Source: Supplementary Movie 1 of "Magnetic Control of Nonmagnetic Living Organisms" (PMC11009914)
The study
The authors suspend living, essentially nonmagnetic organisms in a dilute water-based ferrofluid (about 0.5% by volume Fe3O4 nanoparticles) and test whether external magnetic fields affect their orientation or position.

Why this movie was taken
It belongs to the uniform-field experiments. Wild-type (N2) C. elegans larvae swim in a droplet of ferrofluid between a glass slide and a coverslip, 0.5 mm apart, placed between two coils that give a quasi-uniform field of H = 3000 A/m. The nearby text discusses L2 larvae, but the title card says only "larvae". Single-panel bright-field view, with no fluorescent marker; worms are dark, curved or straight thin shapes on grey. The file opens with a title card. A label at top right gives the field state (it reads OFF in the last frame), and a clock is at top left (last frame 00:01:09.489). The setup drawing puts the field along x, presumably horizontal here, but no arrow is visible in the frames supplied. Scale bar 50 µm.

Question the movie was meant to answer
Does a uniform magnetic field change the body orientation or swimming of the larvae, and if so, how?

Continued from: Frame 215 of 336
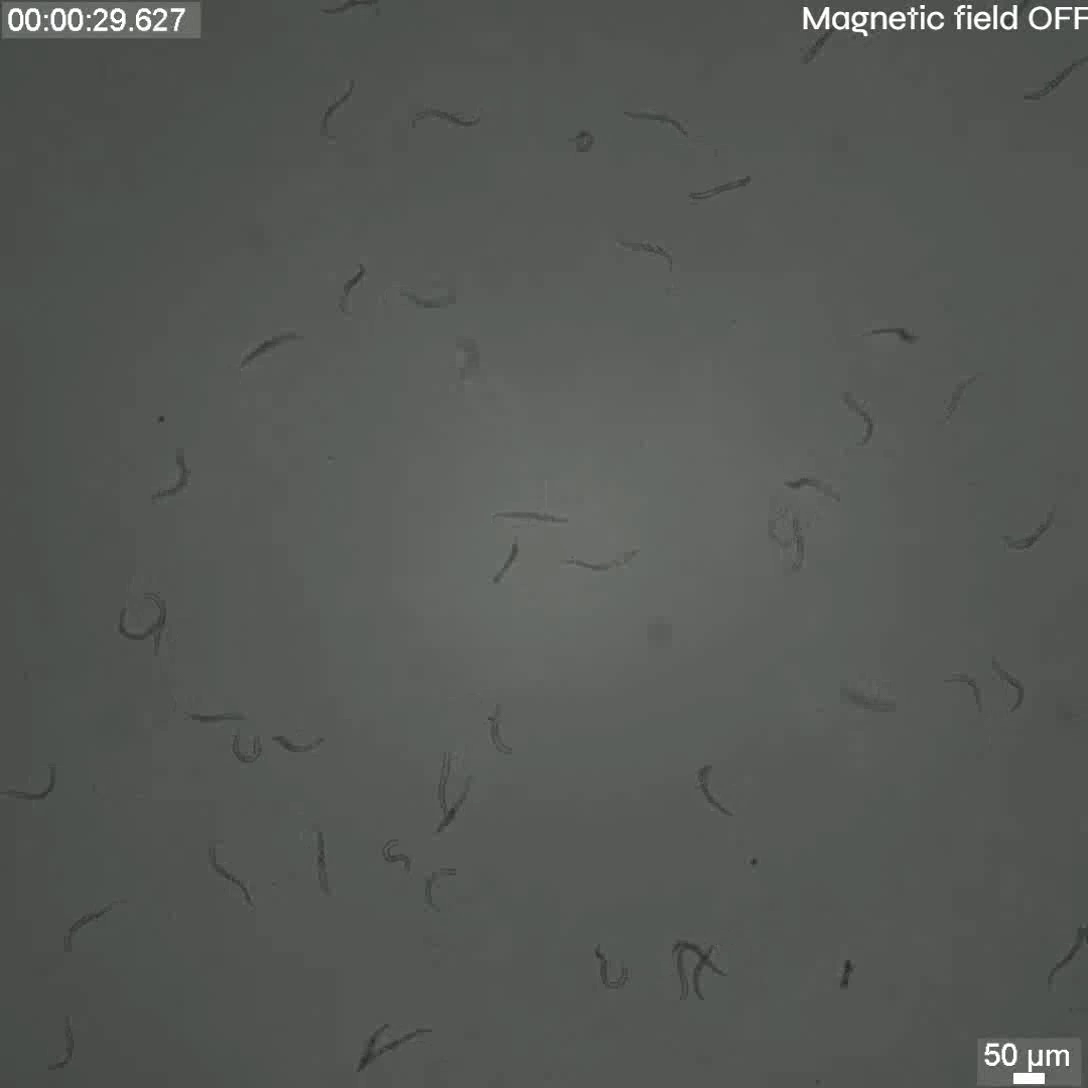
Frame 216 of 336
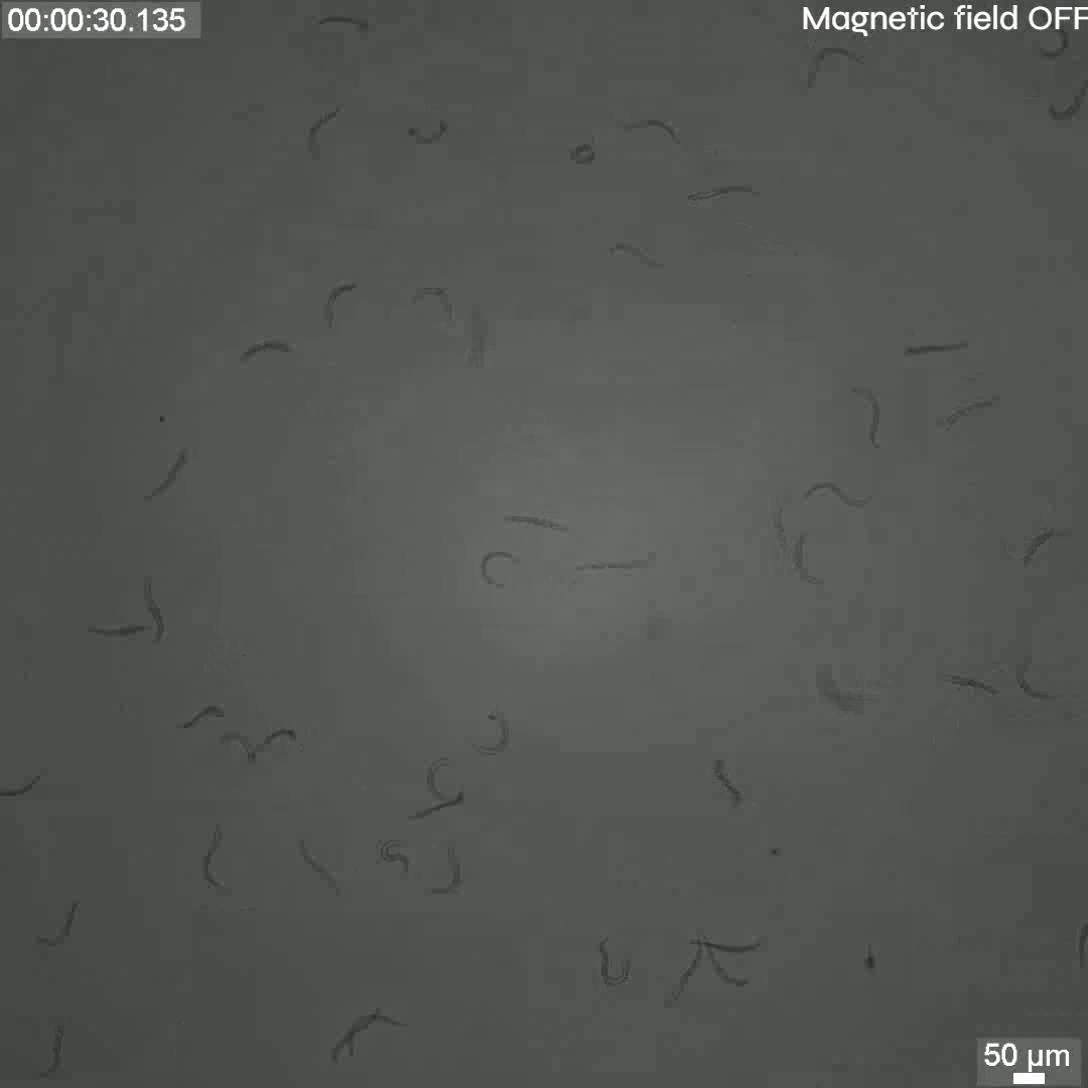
The larvae go through roughly half a swimming stroke in this half second, many swapping the side on which they bend. Two neighbours in the lower left switch from upward-opening curves to arches, and several others flip a C into its mirror image. Their dorsal and ventral muscles are probably exchanging contraction, in line with the roughly 1 s cycle, although faster beats could be missed. The neighbours' matched reversal may be chance phase agreement or brief coupling through the liquid, since adjacent animals differ.

The ring with a tail at the left separates into two larvae, so at least that ring was an overlap rather than one coiled animal. A compact S-shaped larva in the lower group hardly changes, so vigour varies.

Something new also moves the liquid. A speck at lower right that had crept at only about 1 µm/s all through the field-off period jumps about 36 µm, and a nearby larva tipped almost end-on is carried the same way, while a speck at the left and the compact larva, probably stuck, do not move. The nearly straight, motionless larva near the upper group swings from about 17° to about 7° off horizontal. The label still reads OFF, but a sudden shared displacement after 30 s of quiet suggests the field may already be coming on.

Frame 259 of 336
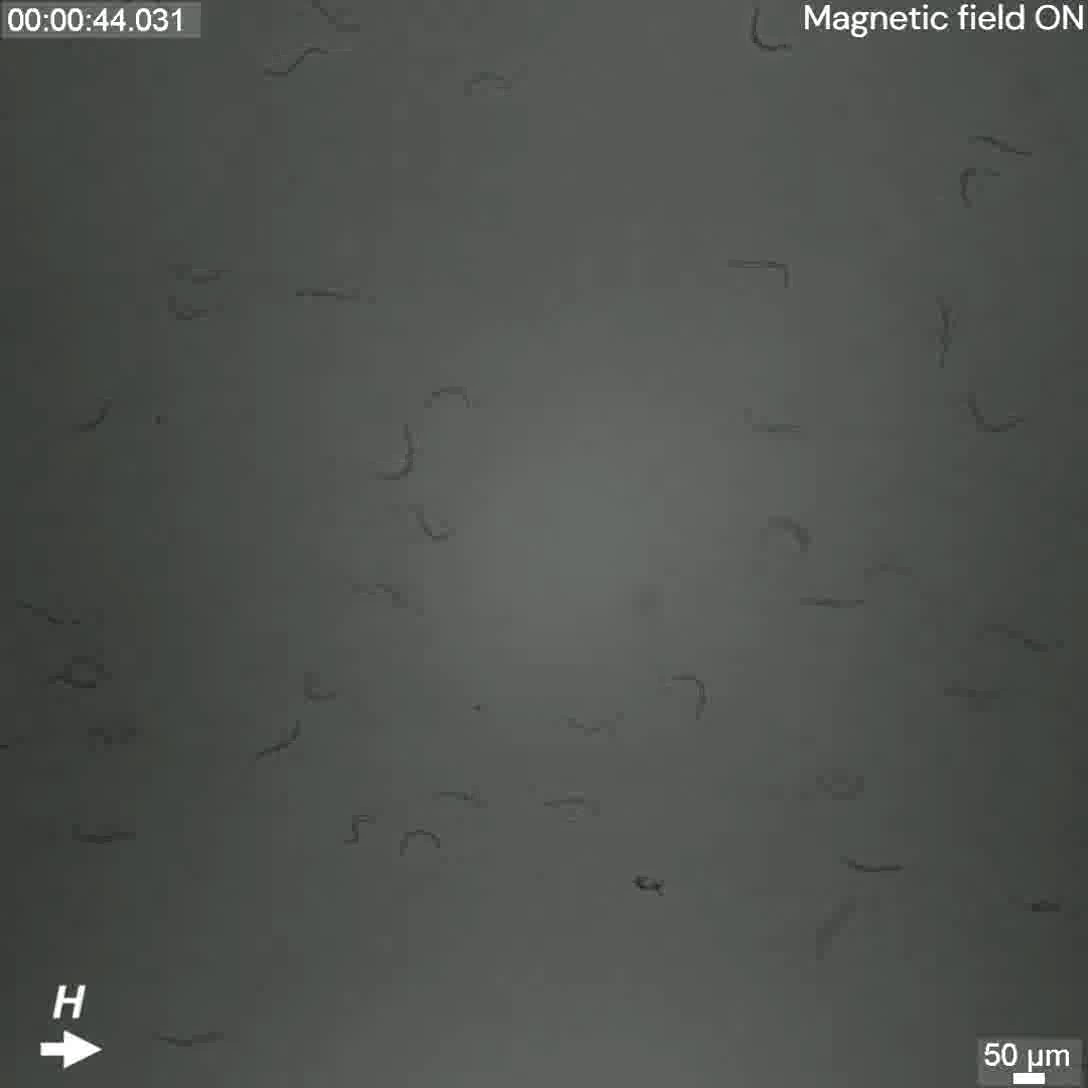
The larvae turn to share an axis once the field comes on at about 30.1 s. A bias along H is already present by 30.7 s, grows for about 2.5 s, and then stays level to 44 s: about 80% of body axes lie within 30° of H, against about 35% before, which is close to chance. The steady level suggests a balance between an aligning torque and the animals' own bending rather than a slow search.

Two larvae show the turn well. The nearly straight, hardly moving one near the upper group, 17° off H before, lies along H by about 32 s without a visible swimming stroke and stays close to it, flexing mainly one tip. A larva tipped almost end-on lies flat along H by 31.7 s. The first favours passive torque, though its turn was small and it had changed angle once with the field off. Elsewhere muscles keep working: C-shaped larvae bow across the field while the line joining their ends stays near it. One larva at the right lies almost across H and the compact S-shaped one stays off-axis.

Larvae are also carried outward along H and inward from the sides, fastest in the first 2–3 s, probably because the magnetized droplet is being stretched along the field. Such a flow could help turn bodies at first, but it fades while alignment holds, so it cannot be what maintains it. Heads cannot be told from tails, so steering is not excluded.

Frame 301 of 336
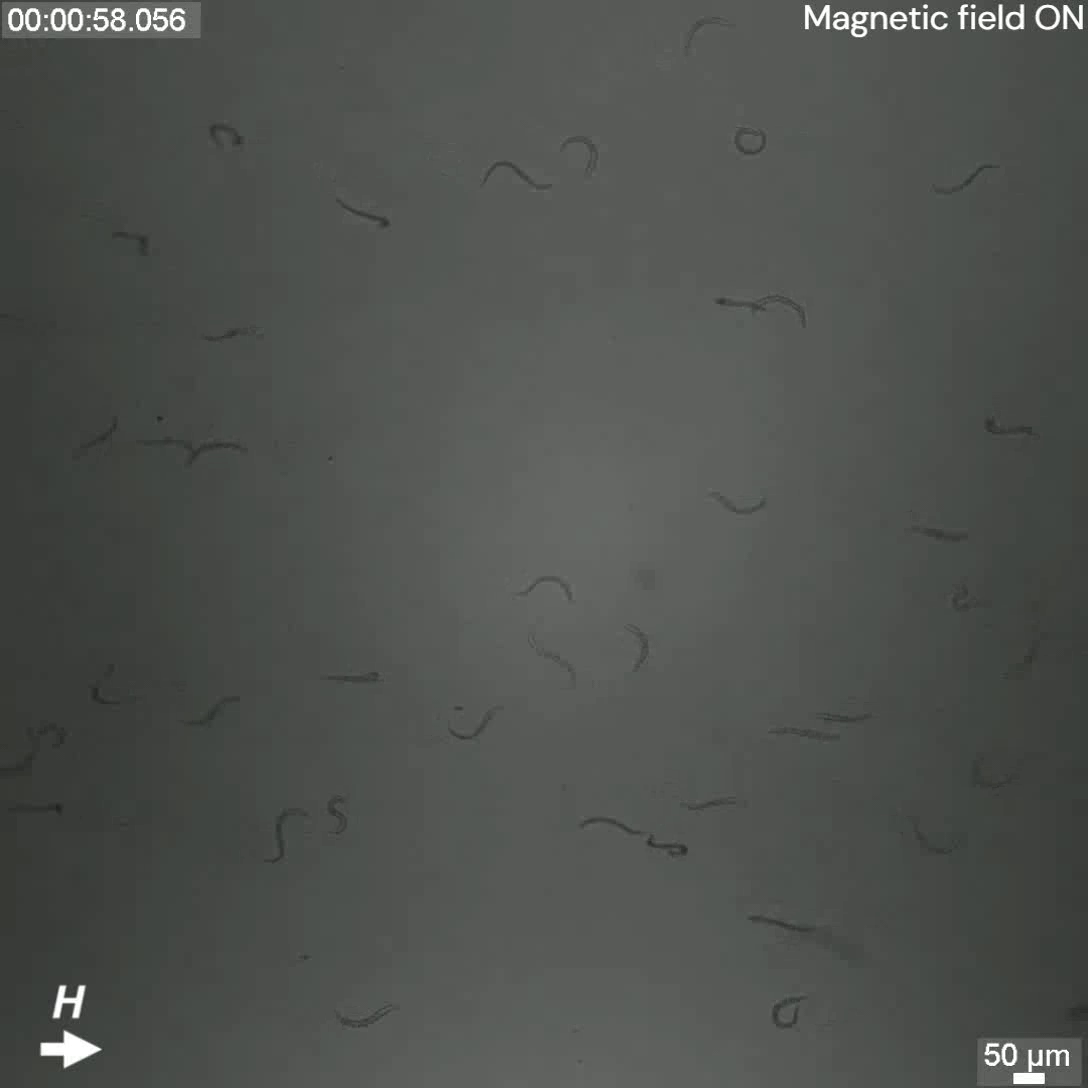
The field keeps the larvae biased along an axis without choosing a direction along it, and their own muscles still supply the movement. Two larvae at the right, which I take to be the same animals from sample to sample, travel in opposite senses roughly along H. One covers about 400 µm against the arrow over these 14 s, its body alternately arched and nearly straight, and the other moves with the arrow for at least the first 5 s. Opposite travel in the same region argues against a shared current, and the earlier outward drift has nearly died away. It fits a head-tail-symmetric torque, although neural steering along an axis remains possible.

The nearly straight larva that turned at the start still lies along H, flexing little but one tip, while the arrow-opposing swimmer slides past it. Staying aligned with so little stroke is what a passive torque would do.

The bias neither tightens nor fades, so torque and bending are probably still in balance, with no sign of adaptation. Tightly bent animals remain the exceptions: the compact S-shaped larva in the lower group barely moves, a darker neighbour coils and tilts almost in place, perhaps stuck, and rings recur among the aligned bodies, with a crosswise C near the centre by 58 s.

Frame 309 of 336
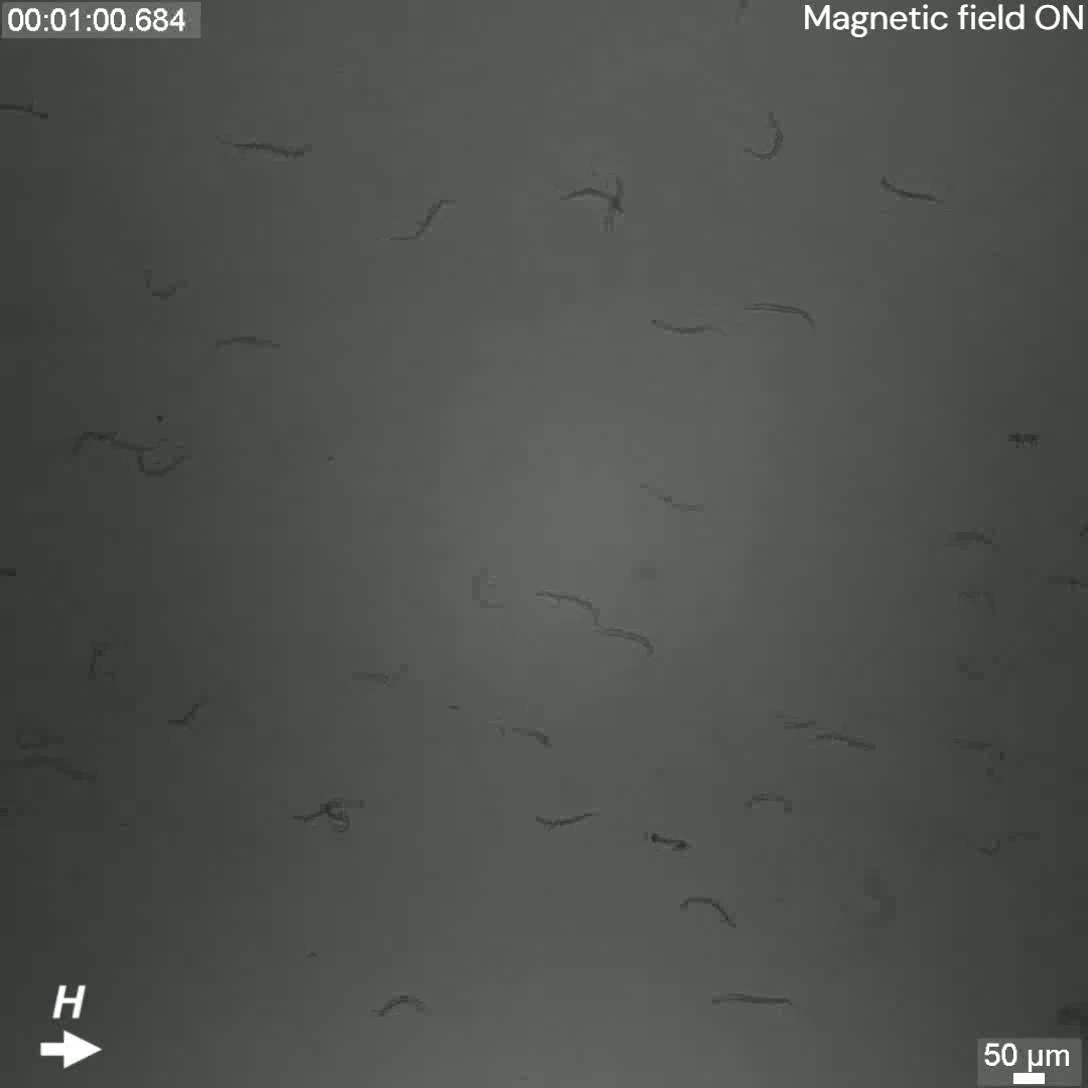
Being off-axis now looks like a temporary posture for some larvae. The tightly ringed larva at the lower right uncoils obliquely by 59.1 s and lies almost straight along H by 60.2 s. The crosswise C near the centre passes through a steep, straighter posture and then arches, ending close to H. These turns by active animals fit a torque that grips better as muscles open the body, although uncoiling or steering could contribute. The upper ring is a counterexample: it also opens but stays steep to the field for more than a second, so extension alone does not bring immediate alignment.

Muscles keep bending aligned animals, and a larva near the lower edge flips its arc while its average axis stays near H. At the right, two closely spaced larvae slide past each other, each covering roughly 60–70 µm in opposite senses along H, so self-propulsion continues and the field still selects no direction.

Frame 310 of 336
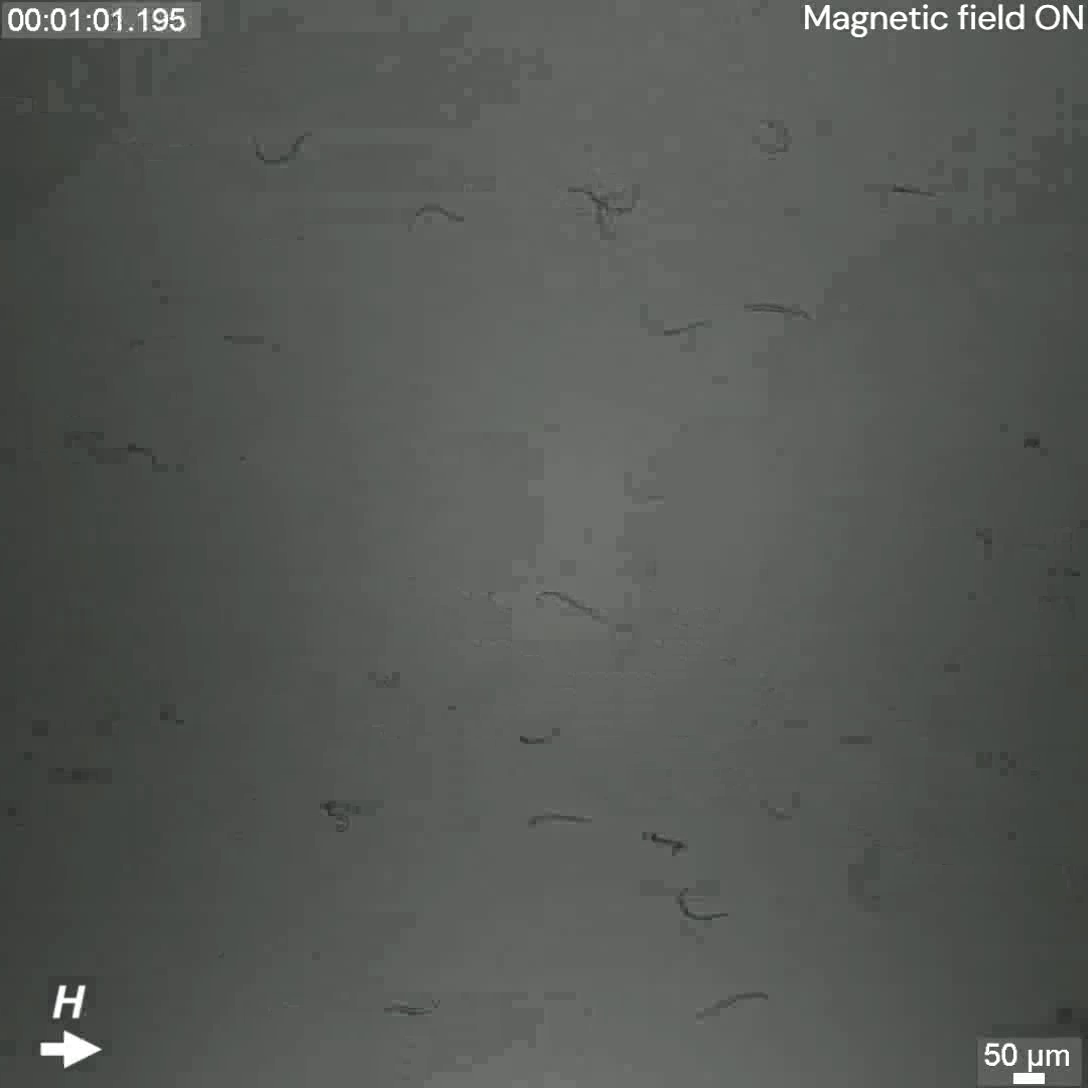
With the field still on, the larvae's muscles swing them through about half a stroke in this half second, so alignment shows as wobble around H rather than a locked posture. Near the upper left, an almost straight larva bends into a deep U, yet the line joining its ends stays close to H. Its neighbour goes from a steep S to an arch with a flatter end-to-end line, and two larvae in the lower group reverse their bends while keeping a similar average axis.

The extended larva near the lower edge does the opposite, going from straight along H to a shallow S tilted roughly 20° away. Its own stroke can evidently outweigh the aligning torque for a moment, so being straight does not guarantee alignment. The upper steep larva curls toward a ring again, so its opening was probably part of repeated coiling. The vanished faint larvae are a compression effect, not departures.

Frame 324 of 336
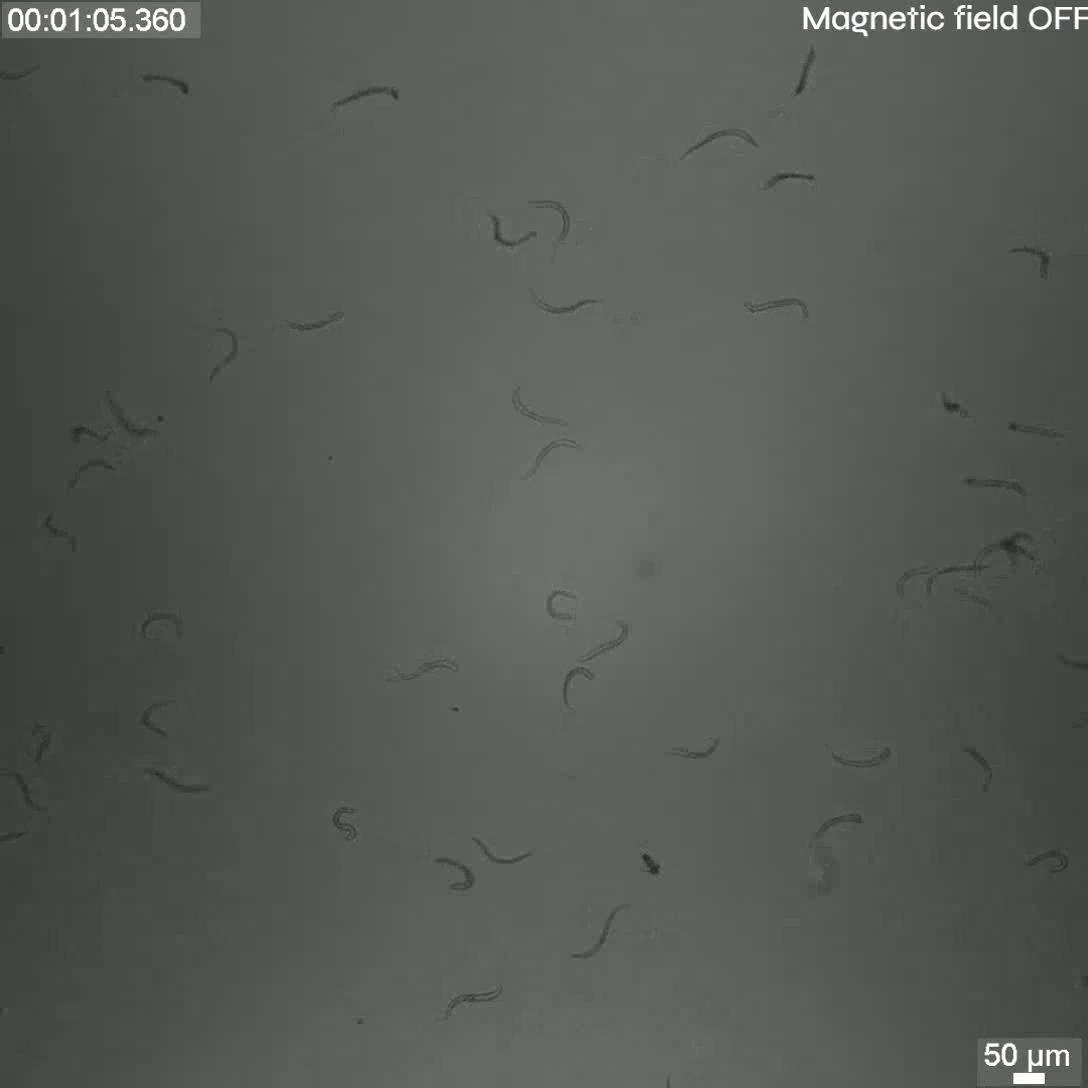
Once the field goes off, the larvae lose about half of their shared alignment almost at once while they keep swimming. The field arrow disappears at 61.2 s but the label reads OFF only from 62.8 s, so the exact moment is uncertain. The shared axis is still strong at 61.7 s and about half as strong by 62.2 s. It then stays partial to 65.4 s, with steep bodies, hooks and C-shapes among many animals still close to the former field direction.

The fast part lasts about one stroke, too short for most larvae to swim onto new courses, so it is probably the swing of each body that torque no longer holds in check. The slower remainder would be true loss of heading. A larva near the upper right goes from oblique to nearly straight across the old axis, while one at the lower left reverses its arc several times and tilts only modestly. The weakly moving, nearly straight larva stays within about 15° of the old axis. That contrast fits passive alignment, in which only a larva's own strokes turn it away, but does not exclude steering.

The compact S-shaped larva keeps its place and nearly the same shape with the field off, so attachment or low activity may explain its misalignment better than a weak torque.

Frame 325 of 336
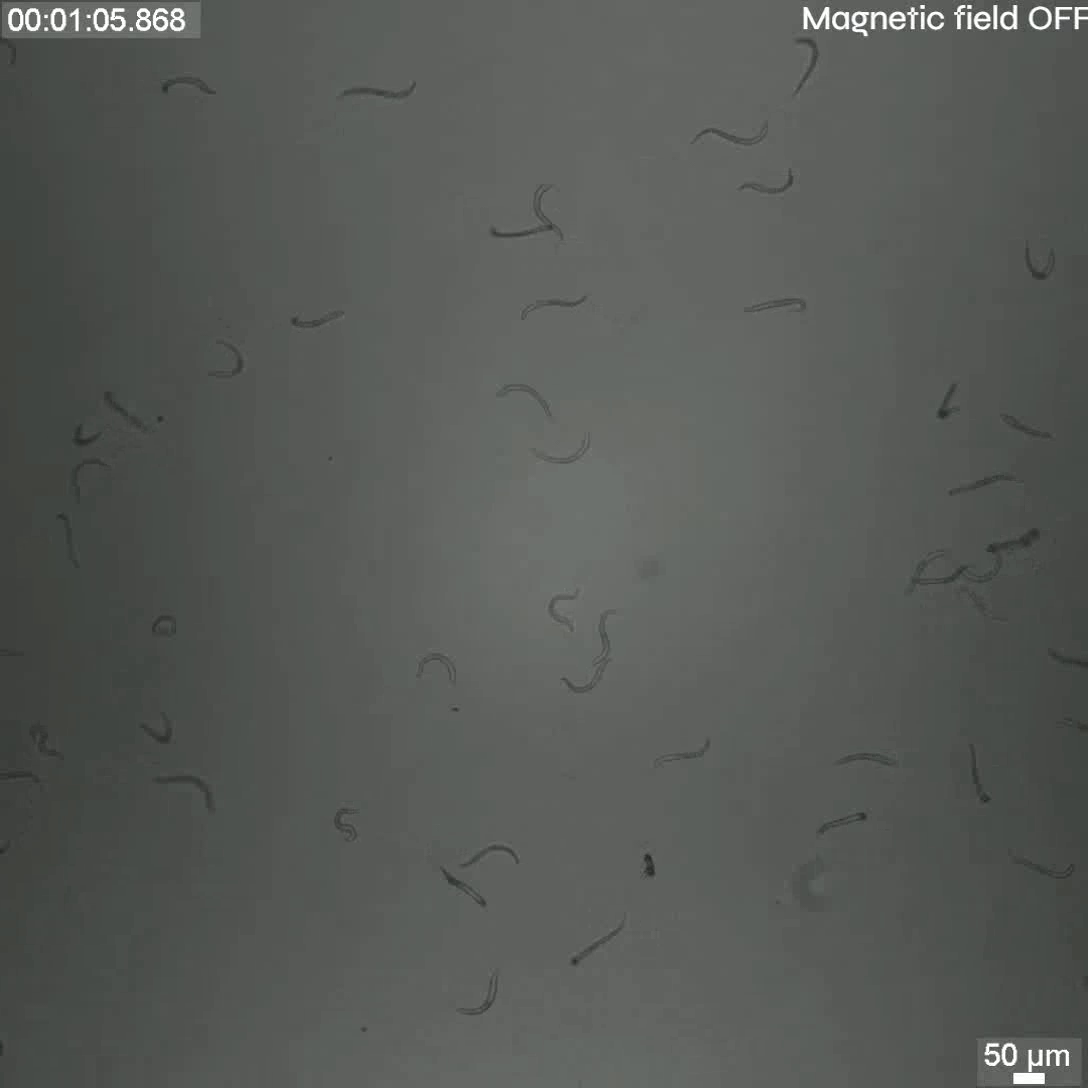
With no field to correct them, the larvae are now turned only by their own strokes, and in this half second many go through roughly half a stroke. Two central neighbours exchange curves, one going from a U to an arch and the other from a flattened arch to a U, so dorsal and ventral muscles are probably trading contraction at much the same rhythm as before. Vigour does not visibly change when the field is removed.

Much of this swinging resembles the wobble seen with the field on, so single tilts are weak evidence of lost alignment. More telling are two larvae in the lower group: one straightens yet stays about 40° off the old axis, and another opens from a hook into a similarly oblique line. Straightening does not bring them back toward the axis, as expected without torque, although half a second is short and one aligned-phase larva also stayed steep.

The compact S-shaped larva again holds its posture while its neighbours beat. It has changed shape only slowly and kept close to one spot throughout, which suggests an attached or weakly active animal rather than a dead one.

